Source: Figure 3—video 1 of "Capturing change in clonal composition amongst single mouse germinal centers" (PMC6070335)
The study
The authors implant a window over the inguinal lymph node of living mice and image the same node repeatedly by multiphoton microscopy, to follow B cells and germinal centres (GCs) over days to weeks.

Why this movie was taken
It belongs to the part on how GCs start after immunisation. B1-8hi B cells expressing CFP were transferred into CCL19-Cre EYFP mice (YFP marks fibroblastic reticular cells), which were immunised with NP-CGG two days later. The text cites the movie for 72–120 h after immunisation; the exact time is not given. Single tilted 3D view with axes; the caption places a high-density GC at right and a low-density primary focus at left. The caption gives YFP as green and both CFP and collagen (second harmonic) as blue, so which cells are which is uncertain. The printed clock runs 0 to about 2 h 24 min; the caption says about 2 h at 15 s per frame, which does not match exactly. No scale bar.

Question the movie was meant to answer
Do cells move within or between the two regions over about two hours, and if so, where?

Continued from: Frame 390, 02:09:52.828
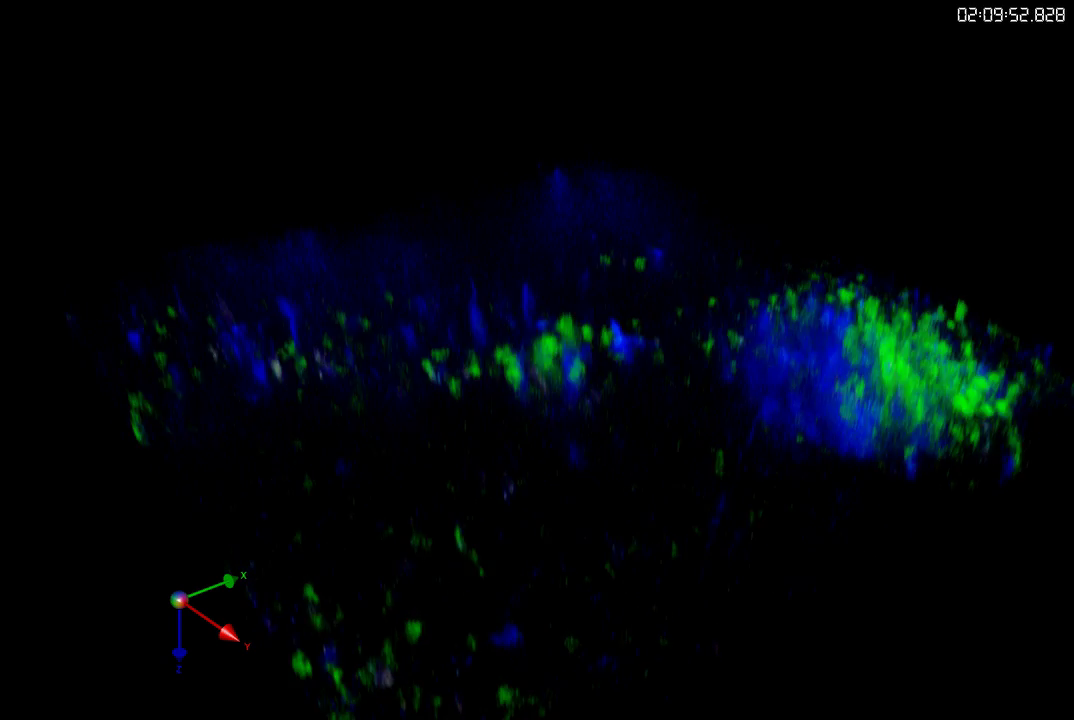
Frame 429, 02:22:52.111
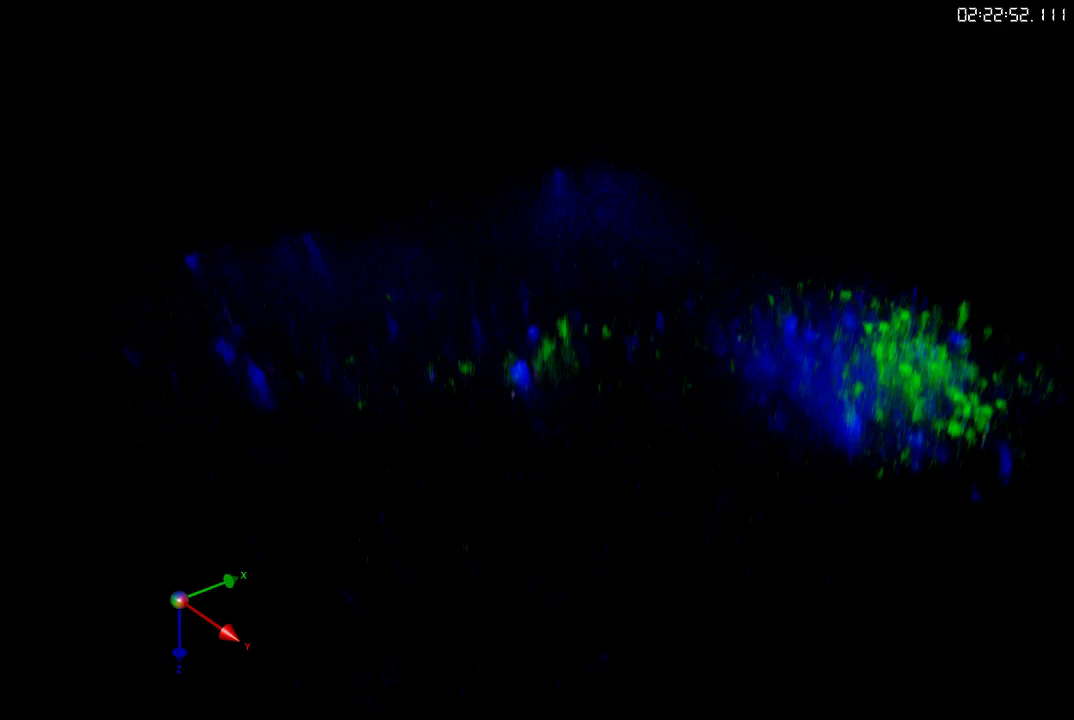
Probable CFP-bearing B cells are still crawling as the deeper tissue fades from view. Above the gap, one steps away from the GC and toward the capsule until about 2 h 16 min, then disappears. From then on, another just beneath the capsule over the focus also moves steadily away from the GC while the capsular haze stays put, so this is migration rather than drift.

The cell stretched from the middle cluster into the gap thins and is lost short of the GC. Another reaches the cluster's superficial edge and gains mixed signal at about 2 h 18 min. A bright body later lies on the focus-facing side, perhaps the same cell after crossing, though its path is incomplete.

Deep bodies in both channels fade largely in place, and the superficial collagen haze also loses about half its signal. Collagen's second harmonic does not bleach, so excitation, collection or focus is probably failing through much of the depth, hitting the dim deep tissue hardest, rather than cells departing or YFP bleaching alone. The GC's apparent shrinkage therefore cannot be read as cell loss. Across the movie, cells wander and meet locally and some move between the GC border and the middle cluster, but none is followed between the GC and the focus; rare or hidden traffic remains possible.

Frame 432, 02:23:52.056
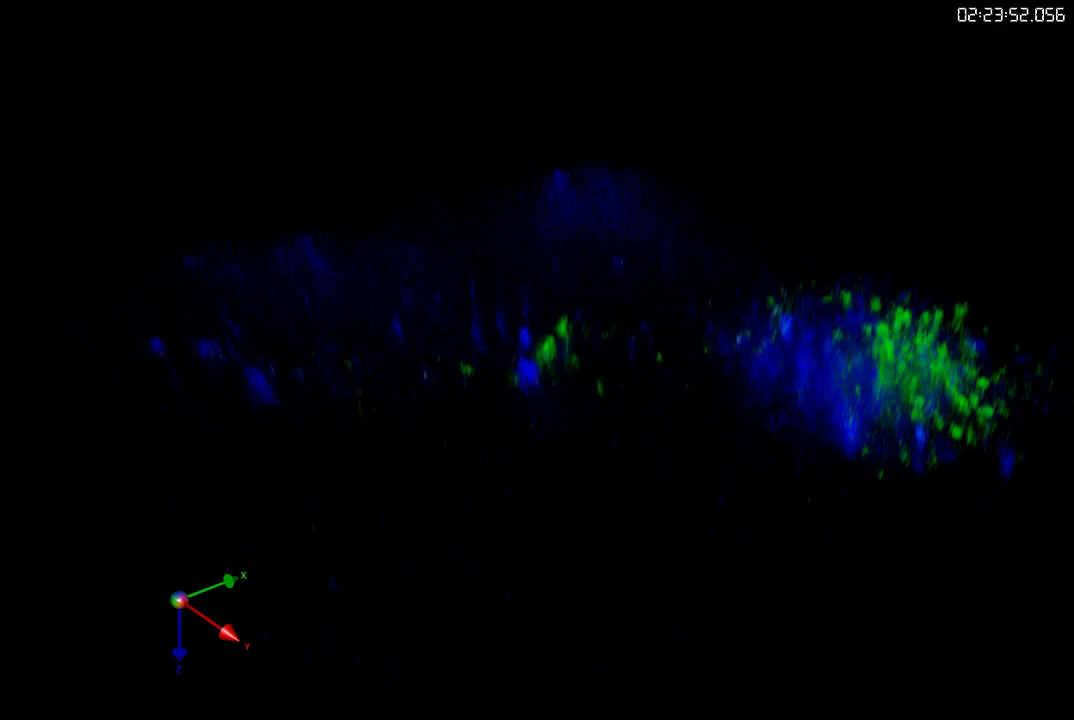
Probable CFP-bearing B cells are still making local adjustments in this last minute, and the two sites remain separate. On the focus-facing side of the middle cluster, a small body and the larger bright one below it draw closer, while the neighbouring YFP-channel bodies hardly move. This fits another local contact, although overlap along depth could look the same.

In the upper focus, one body shifts slightly away from the GC while a larger neighbour stays put. The cell beneath the capsule fades near its last position, so its destination is unknown.

At the GC, a body near the superficial gap-facing edge gains mixed signal, and one at the deep margin becomes longer and brighter. A small body below that margin is lost without a path. The dense mass and its flanking patch persist. The movie therefore supports local wandering, with some traffic between the GC border and the middle cluster but none followed between the GC and the focus; fading tissue and incomplete tracks cannot exclude it.

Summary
After immunisation, NP-binding B cells are known to divide and either form plasmablast foci or gather in GCs. Here a dense GC and a scattered primary focus lie apart, with a small cluster between them. Most YFP-channel bodies keep their places, as stroma should, while CFP/collagen-channel bodies, probably CFP-bearing B cells, crawl past them and past fixed fibres. They stop, turn and touch briefly: two overlap in the upper focus at about 11 min and part by 16 min. One body travels within or over the GC from 15 to 21 min and returns from 27 min; others follow and reverse later. Between 51 and 61 min, a large cell moves from the deep focus to the upper focus. Two bodies leave the middle cluster's edge at about 65 min and reach the GC border by 73 min. From 79 to 97 min another moves from that border to the cluster's edge, and a second passes from the gap across the cluster by 89 min. Others gather and disperse there until about 2 h 05 min. Late on, tissue fades largely in place and even collagen signal drops, more like failing signal than cell departure. The GC and middle cluster remain recognisable to the end.

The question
The movie answers partly. Cells clearly move within the focus (51–61 min journey; 1 h 37–1 h 45 min opposing paths), and probably within the GC (15–30, 40–61 min), although travel over its surface could look the same. Their headings are mixed, with no net flow. Cells also travel between the GC border and the middle cluster in both directions (65–73 min toward the GC; 79–97 min away from it) and through or across that cluster toward the focus (84–89 min). The tissue between the sites is therefore crossed in part. No cell is followed from the GC to the focus or back, and no entry into or exit from the GC interior is established. Lost identities (77 min), a tilted view that mixes depth with distance, uncertain labels and late fading mean rare exchange cannot be excluded.

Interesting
1. The YFP channel shows many rounded, separate bodies, even filling the GC, yet they hardly move: under 10% of those tracked shifted more than most of a body width in seven minutes, against 12–41% in the CFP/collagen channel. This supports the caption's labels, with stromal cell bodies whose thin processes are too dim. Crawling bodies often show both signals with no neighbour, so CFP may spill into the YFP channel. I am fairly sure of the stillness, less of the stromal type. Single-label mice, spectral unmixing and CD35 or MAdCAM-1 staining would test this.

2. A CFP/collagen-channel patch flanks the GC on its gap-facing side throughout. It could be a B cell subset, a GC zone or matrix. Its persistence is clear, its meaning a guess; its late expansion may be a sampling shift. Staining the same node for CFP, CD35 and Bcl6, with second harmonic recorded separately, would distinguish these.

3. Mobile cells repeatedly gather at and leave the middle cluster, some coming from or going to the GC border, while its YFP-channel bodies hardly move. It could be a waystation supplying antigen, T cell help or chemokine. Gathering is moderately certain, function speculative. Photoactivating cells there, labelling T cells and blocking CXCR5 or CCR7 ligands would test it.

